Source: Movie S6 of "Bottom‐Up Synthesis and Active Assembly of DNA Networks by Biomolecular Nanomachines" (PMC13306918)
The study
The authors work in a cell-free system with two protein machines. DNA template is tethered to microtubules, and Φ29 DNA polymerase extends the tethered DNA by rolling circle amplification in a tube. The microtubules are then put in a flow cell whose glass is coated with kinesin motor proteins, and ATP is added as fuel for gliding. The authors ask what the motors do to the DNA and which contacts (DNA with DNA, microtubule with microtubule, microtubule with DNA) matter.

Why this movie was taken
It is one of several close views of individual contacts, here between microtubules and a DNA filament that is already stretched across the field. Confocal time series with red and green channels merged: microtubules red, DNA green; yellow is where the two signals overlap. One panel, about 3.3 s between images, played at 7 images per second. No clock or scale bar is visible; the paper gives microtubule length as 7.4 ± 2.1 µm. The polymerase incubation time and tubulin concentration for this movie are not stated.

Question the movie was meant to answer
What happens to the microtubules, and to the DNA filament, where they meet?

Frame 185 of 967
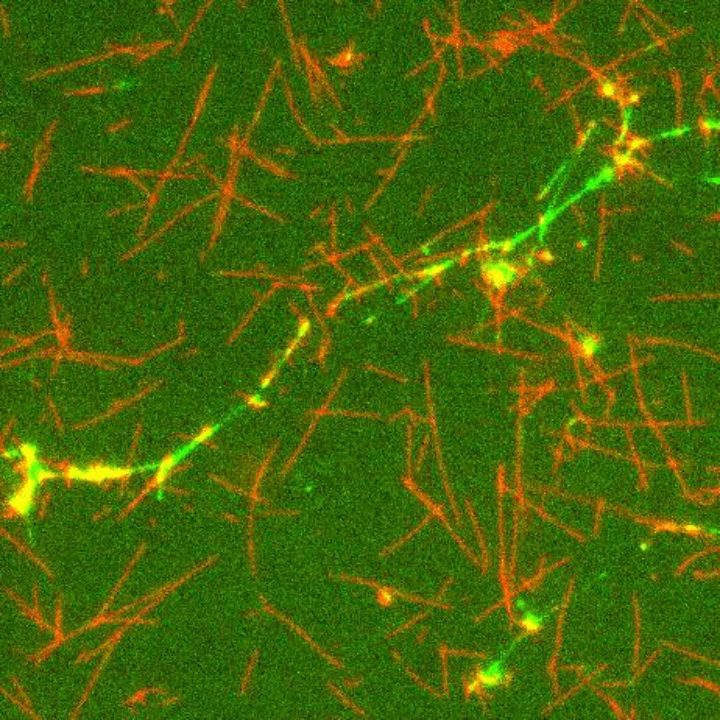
Kinesin motors fixed to the glass use ATP to step toward microtubule plus ends, so each microtubule glides with its minus end leading. Some microtubules carry tethered DNA that Φ29 polymerase has copied round and round its circular template, displacing the previous strand, so the product should be long, flexible tandem repeats. These are usually assumed to be single-stranded, but long Φ29 reactions without single-strand-binding protein can also make much double-stranded DNA [PMC4176320]. Such strands can entangle, and microtubules moving apart can then draw them into filaments. The test here is what happens when microtubules meet a filament already formed: they might cross, stick, turn along it or deform it.

At this point the DNA forms a branching filament between dense DNA–microtubule clusters. Its straight segments suggest tension, probably from motors pulling on attached microtubules. Some stretches show DNA alone, notably the thick strand that frays into finer ones near a cluster, while others overlap with microtubule signal, consistent with microtubules lying along the DNA, though overlap alone cannot prove binding. Midway the DNA signal breaks off near several microtubules, so the filament may be ruptured there or too thin to detect. Most surrounding microtubules carry no visible DNA and point in many directions, often crossing one another, so there is no field-wide alignment. Gliding itself cannot be judged from one frame.

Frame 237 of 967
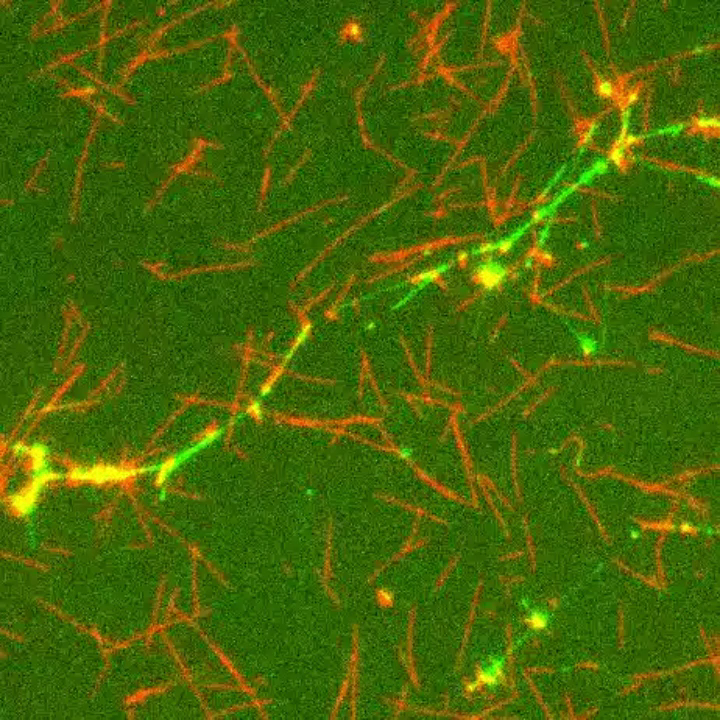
Kinesin-driven gliding is clearly active: within only about 40 s the free microtubules have almost completely rearranged, yet the DNA filament keeps its course, branches and midway gap. Microtubules repeatedly overlap the filament and later clear it without visibly displacing it, so most contacts look transient. A DNA cluster below the filament, for instance, loses its crossing microtubules while its DNA stays, which shows that some earlier overlap was only passing traffic. The microtubule beside the gap also leaves, exposing a very faint DNA strand, so part of that stretch is thin DNA rather than none.

Other microtubules remain on the filament and in its clusters, probably held by tethered or entangled DNA. Opposing motor forces, or adhesion to the glass, could keep the filament still. Late on, several microtubules lie nearly parallel to its middle, which may be guidance or chance. Away from the filament, a DNA-bearing microtubule curls and changes shape in place, as expected if it is pinned while motors keep pushing; simulated filaments pinned at one end rotate or beat in this way [PMC12056559].

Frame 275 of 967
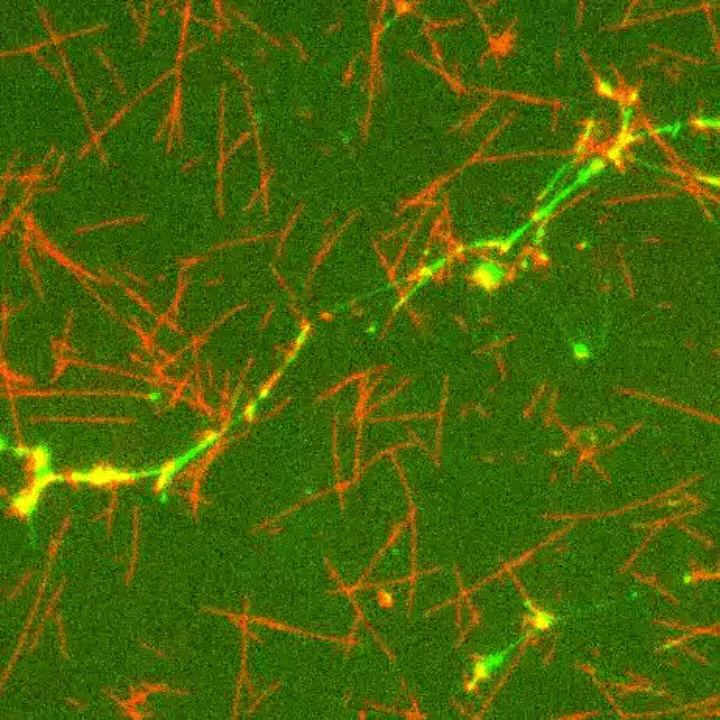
Kinesin carries even a DNA-bearing microtubule across the filament without lasting capture. Over about 30 s, a long microtubule trailing DNA crosses at the bend between the left cluster and the gap, and its DNA spot emerges on the far side still attached. At first the spot lags behind on a faint strand, then jumps about 5 µm forward to the microtubule's tail within one image, probably because a stretched trailing tether let go and recoiled. It then crosses at a steady 0.5–0.6 µm/s without slowing at the filament, so any DNA–DNA contact there was too weak to brake the motors. The filament barely moves, so it is firmly anchored.

By the end, more microtubules converge on this bend; whether they are held or just arriving together is unclear. The microtubules that earlier lay parallel to the filament's middle have mostly moved on, which weakens the case for lasting guidance there.

Below the filament, a faint strand from the lower DNA cluster swings abruptly by about 25° to a new course, probably because the DNA-bearing microtubule holding its far end moved or let go under tension. The curled microtubule keeps looping in place, still consistent with pinning.

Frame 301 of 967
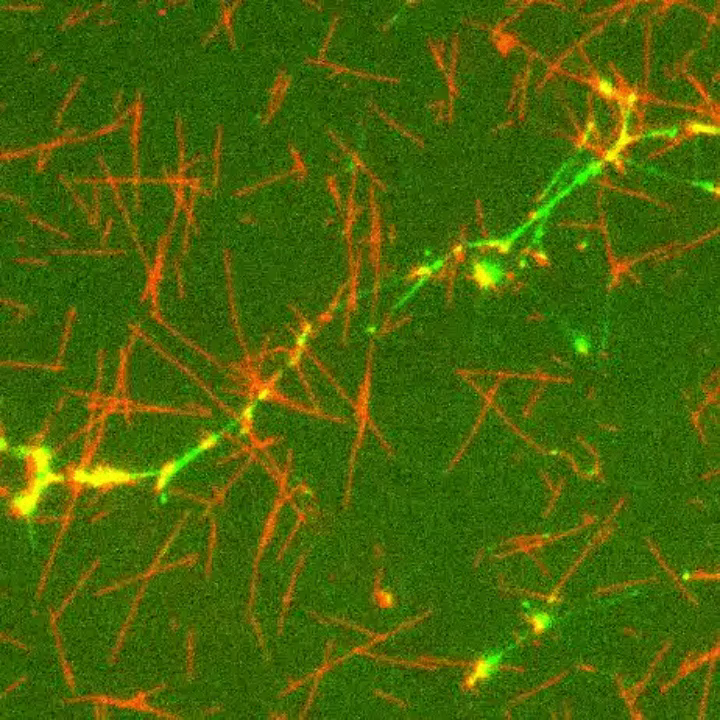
Kinesin-driven traffic continues to cross the filament without breaking it or moving it far, and the last crowding now looks mostly like passage. Over about 20 s, the microtubules bunched at the bend move on, while others arriving from the upper-left side converge farther along, toward the gap. By the end several cross there in a star-like knot, some protruding on the far side. Their different angles argue against the filament steering them into alignment, though brief snagging could help the knot build.

Beyond the gap, the crowd over the filament's left end largely clears, leaving a DNA spur that had overlapped microtubule signal and a few short microtubule remnants, which are probably the truly attached ones.

A microtubule with a DNA spot at its trailing end, the one that crossed earlier, glides leftward and out of view at about 0.6 µm/s, a normal order of speed for kinesin (up to about 0.9–1 µm/s in DNA-free assays [PMC3108588]). Tethered DNA alone therefore does not stall gliding; sustained holding probably needs entanglement or anchorage. The curled microtubule keeps changing shape in place.

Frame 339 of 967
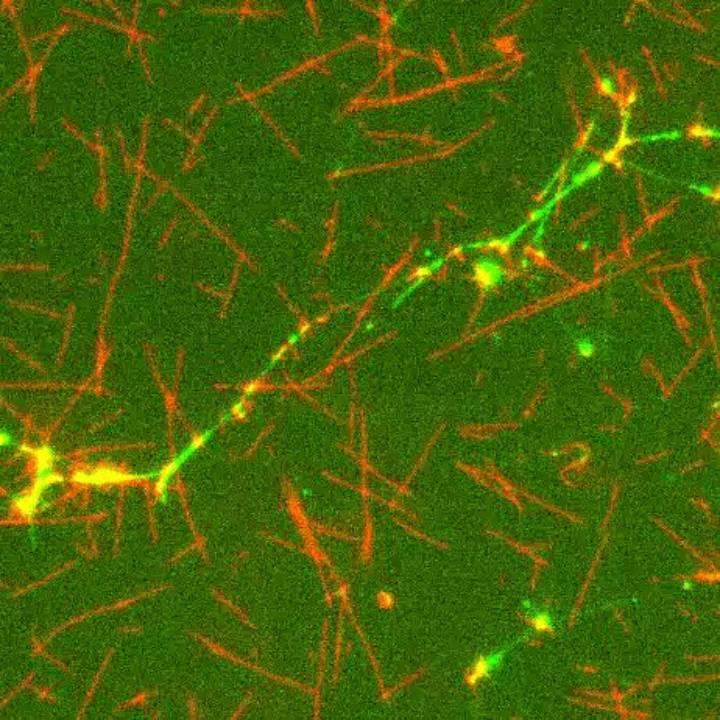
The knot at the bend came apart because kinesin carried its microtubules on through, so snagging there was temporary. Over about 30 s, several emerge as a fan on the lower side, briefly seeming to pivot from the filament, then glide away as a loose bundle. Microtubules across the field keep moving from image to image throughout, so this is normal motor transport rather than a stall and restart.

As this load departs, the bent middle of the filament springs back to a straighter course by about 0.6 µm within roughly 7 s, its DNA spots shifting slightly sideways. That suggests crossing microtubules had been pulling it out of line, with tension along the DNA drawing it back. The filament is therefore firmly anchored at its ends but yields elastically between them, which refines my earlier view that crossings barely move it. Short stretches of microtubule signal remain strung along the DNA, probably tethered fragments.

Below the filament, the faint strand from the lower DNA cluster keeps its new course, although it is near the limit of detection in single images, so that tether still holds. The curled microtubule still flexes in place.

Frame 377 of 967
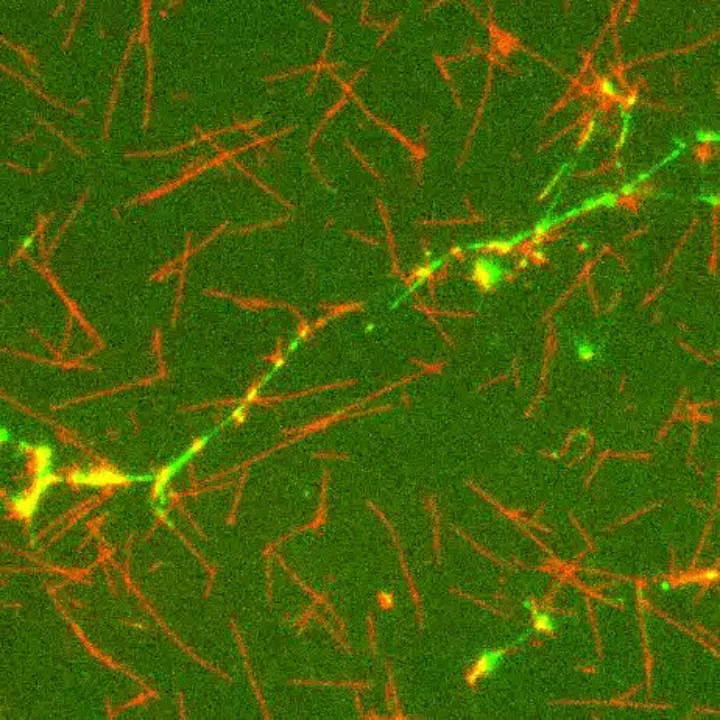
The right-hand DNA junction gives way, the first clear structural failure of the filament. It holds for nearly the whole 30 s while microtubules crowd the cluster above it. Then, between the last two images, so within about 3 s, the thick strand parts from the branch tying it to that cluster and swings down by more than 2 µm into a straighter line toward the DNA at the right edge. The old branch is left hanging from the cluster, apparently with a loose lower end, while microtubule remnants seem to move with the junction. This fast, localized shift suggests release of stored tension, through rupture or through slipping of entangled strands; motors pulling on the crowded cluster probably added load, but the frames do not show the pull directly.

The filament left of the gap barely responds, so nearer anchors or the weak gap probably isolate it. My claim of firm anchorage therefore needs limiting: individual attachments can fail. At the left bend, microtubules continue to cross, and the DNA spur finally lengthens beside a departing microtubule, perhaps drawn out by it.

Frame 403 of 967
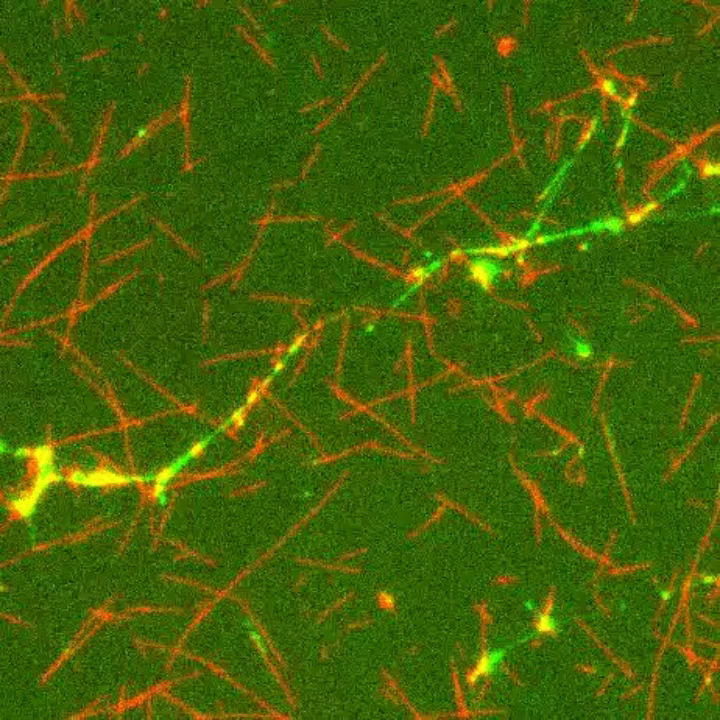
The failed right-hand junction now transfers its load to the remaining strands. Within the first two or three images, under 10 s, the thick DNA, with microtubule remnants attached, drops about 1.5 µm further and lines up with the faint lower strand running to the right edge. The DNA cluster at that edge drops by a similar distance, so the outer anchor gave way too, and the upper strand tied to it, previously straight, now curves as if slack. The filament then stays almost still, so this is a quick relaxation to a new force balance. One fine branch still ties the upper cluster to the filament and looks taut, so the earlier failure was partial.

At the left bend, a microtubule carries DNA off the spur, leaving a shorter stub. Once separate, the DNA-bearing piece glides away at about 0.5–0.6 µm/s, close to the speed of other DNA-bearing microtubules, so nothing holds it back any longer. This supports motor pulling: a weakly held strand was probably stretched until it slipped or broke. The main filament beside it holds, and other microtubules cross without visible damage.

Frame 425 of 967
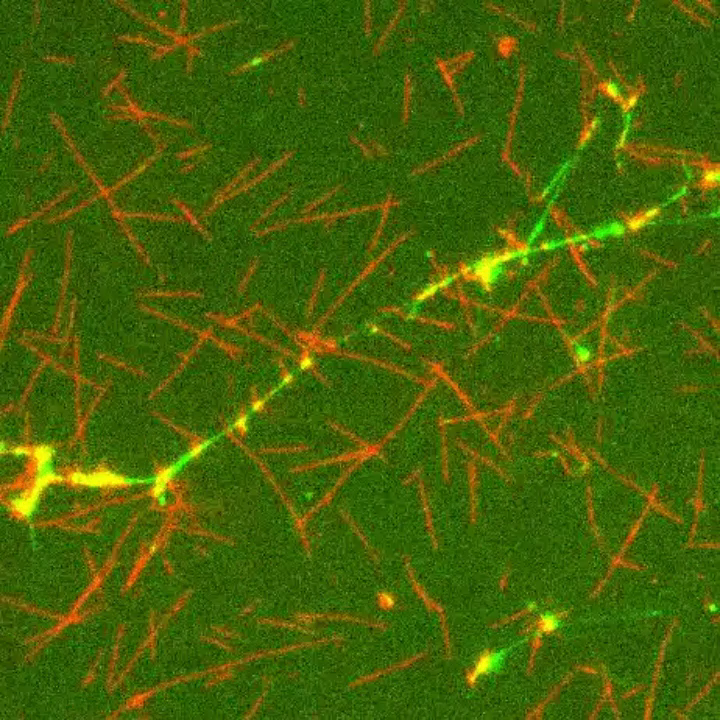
The filament abruptly straightens through its middle, another sudden release of stored tension. It keeps its kinked course for about 13 s while kinesin-driven microtubules cross and gather beside the gap. Then, between the last two images, so within about 3 s, the kinked DNA right of the gap drops some 1.5 µm into line with the neighbouring DNA cluster, and the upper end of the left segment shifts down by about 1 µm too. A small DNA spot beside the old kink stays put, suggesting that a surface or entanglement anchor let go there. Converging microtubules may have added the load, but the trigger is not visible.

Both sides move together, and the faint strand across the gap moves with them, now lying over a DNA spot it had previously passed above. The gap is therefore probably bridged by thin, load-bearing DNA, correcting my suggestion that it isolates the two sides.

The faint strand from the lower DNA cluster pivots by about 10° to a shallower course, so its far end has shifted while the tether holds. The left anchor and the upper-cluster branch still hold.

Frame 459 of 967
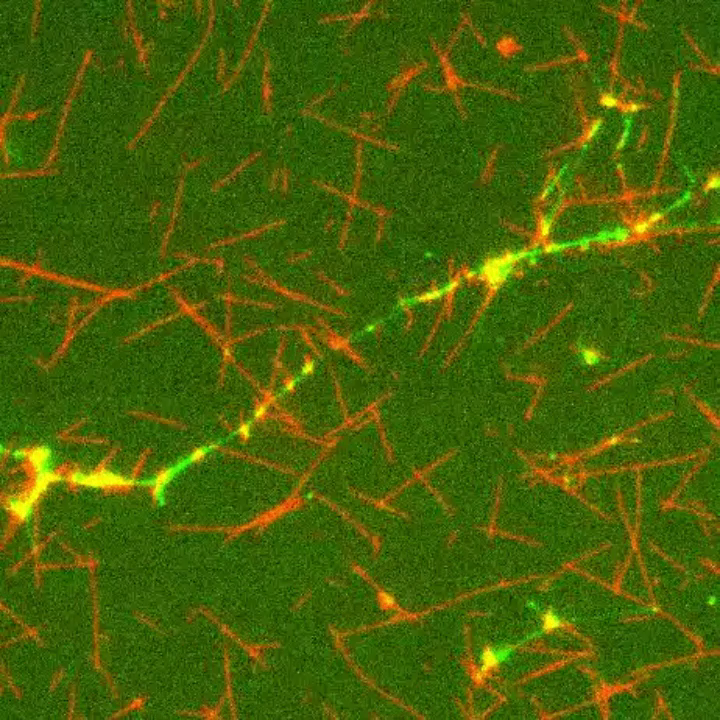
The main filament holds its straighter course for about 26 s, sinking only 0.2–0.4 µm, so last interval's release reached a near-stable force balance rather than starting wholesale collapse. Kinesin-driven microtubules keep crossing it. The bundle crowding the left bend clears early and leaves the DNA stub attached. Thin DNA still spans the gap through the DNA spot there, consistent with a bridge.

The weak point is again the branch to the upper cluster. It stays straight until roughly the last 10 s, when microtubules converge and its lower part bends and joins the filament nearly 1 µm farther toward the right edge. Motor pulling probably dragged or re-routed the strand, although overlapping microtubules hide whether any of it broke.

Away from the filament, a DNA-carrying microtubule glides out of view, again showing that tethered DNA need not stop motility. The faint tether from the lower DNA cluster stays in place at its shallower angle, so this weaker contact also holds.

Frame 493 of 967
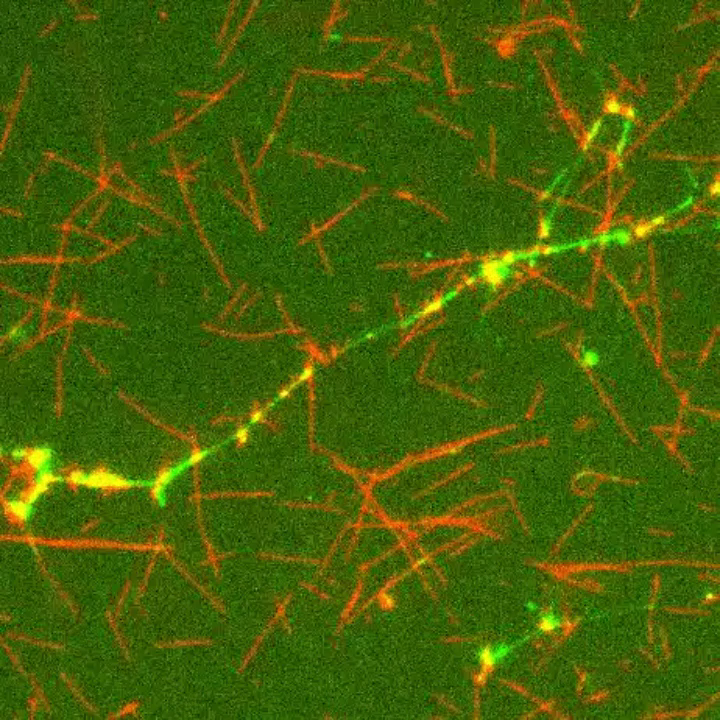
The filament slides into a straighter shape just right of the gap, so it is still relaxing after the earlier release rather than being at a final balance. Between the gap and the neighbouring cluster, the DNA keeps its slight kink for about 10 s. Then, over roughly the next 15 s, it drops about 1.5 µm toward the straight line between its neighbours and stays there. This is slower than the single-image jumps before, more like a snag sliding under standing tension than a clean break; a side-pulling microtubule may have let go. A continuous thin strand now shows across much of the gap, strengthening the case for a load-bearing bridge. The left bend and upper-cluster branch hold while kinesin-driven microtubules keep crossing.

Below the filament, microtubules merge into shared, branching streams, probably through collisions with each other, since most carry no visible DNA. One microtubule with a DNA speck glides steadily through, while another curls into a loop, perhaps pinned at its leading end.

The faint tether from the lower DNA cluster persists and begins to pivot upward, so its far end is being moved while the strand stays intact.

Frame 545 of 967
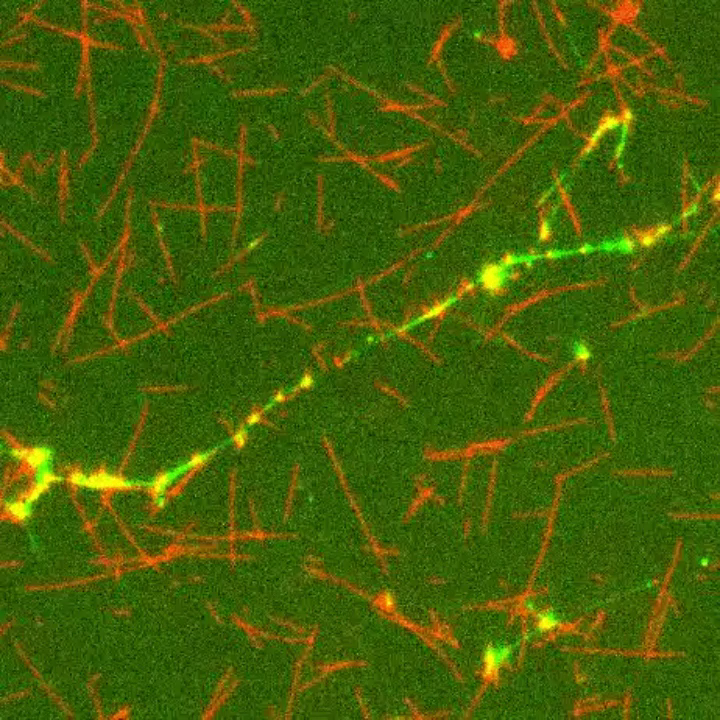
The main filament stays intact for about 40 s and settles only slightly, so its remaining anchors still nearly balance the motor forces. The left segment's end beside the gap and the thick DNA toward the right edge both sink by about 0.5 µm, mainly in the second half. The DNA cluster at the right edge creeps the same way, so part of this is a slowly yielding anchor rather than strands slipping within the filament. The gap's DNA remains faint. Kinesin meanwhile disperses the streams below, so those collisions between microtubules gave no lasting order. A DNA-bearing microtubule glides freely toward the upper right.

The clearest mechanical change is in the faint strand from the lower DNA cluster. Its far end appears to be a small DNA spot that creeps upward, and the strand pivots by about 10° to stay in line with it at nearly constant length. That suggests one taut tether being dragged sideways, probably by microtubules, which favours the same strand persisting over repeated redrawing.

Departing microtubules leave the upper cluster's right arm dangling short of the filament, supporting the earlier detachment. The cluster's top drops nearly 1 µm toward the filament in the first 10 s, as expected if the remaining branch pulls on it.

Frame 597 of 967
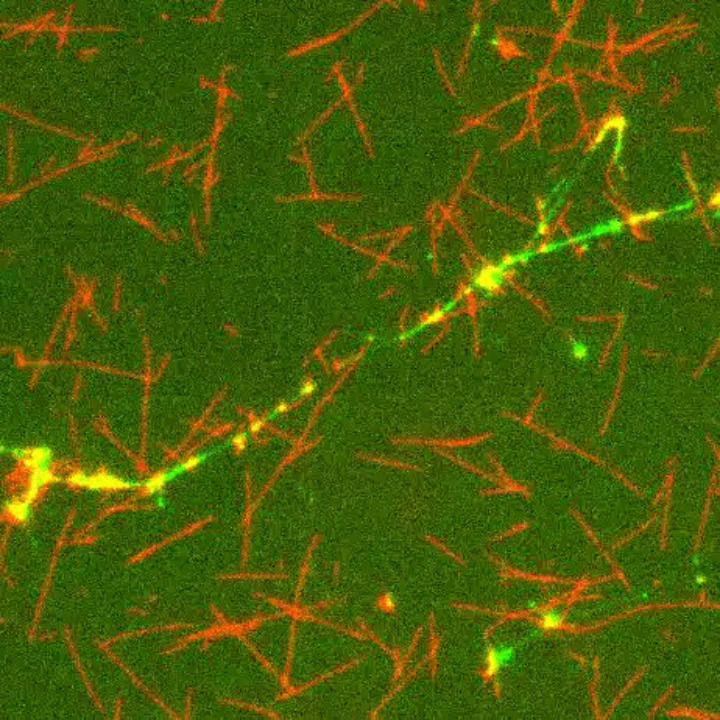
The right-hand filament straightens again, this time by lifting, which reverses the slow sinking of the last interval. At first the thick DNA still runs flat from its cluster before turning up to the right edge. That kink blurs for two images, as if freed DNA were fluctuating, then moves up by about 1 µm in the first 15 s or so while microtubules cross it, and creeps on until the strand is almost one line. The cluster at the right edge does not rise with it, so a local side attachment, to a microtubule or the glass, probably let go under standing tension.

The lower tether behaves similarly: over about 20 s it pivots back and then stays. So the earlier upward drag was partly recoverable, supporting a taut elastic tether.

The gap's bridge shifts too. In the last 10–15 s, the DNA just right of it sinks slightly, and the thin strand slips off the DNA spot it had crossed, running straight about 0.7 µm below it. The spot stays put, so it is probably stuck to the glass and had been holding the strand up; the bridge itself stays continuous. The left bend and its stub hold while kinesin-driven microtubules keep crossing.

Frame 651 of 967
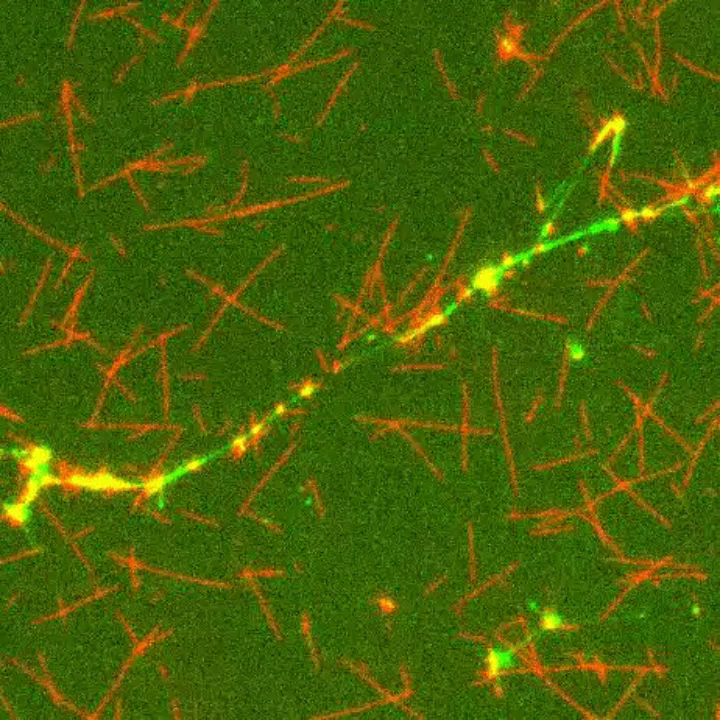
The filament spends about 43 s close to force balance: the left bend, its stub and the spots along the left segment hold while kinesin-driven microtubules cross. The gap also survives. The DNA just right of it sinks only slightly more, and a faint straight strand still runs across it, clear of the stationary DNA spot, so the bridge is intact under its new course.

From about halfway, microtubules crowd the left segment, then the gap, and finally the DNA to its right, where several lie nearly parallel to it. They may be travelling along the filament, but I cannot follow individuals well enough to separate guidance from successive arrivals.

Other strands do yield. Late on, the branch to the upper cluster loses its lower kink and runs straighter to the filament, while a short microtubule remnant splays off, probably a side attachment letting go. The DNA cluster at the right edge shifts back up by about 0.6 µm, another anchor that yields without failing. The lower tether keeps nearly the same angle. Microtubules largely clear the left cluster, leaving its DNA intact.

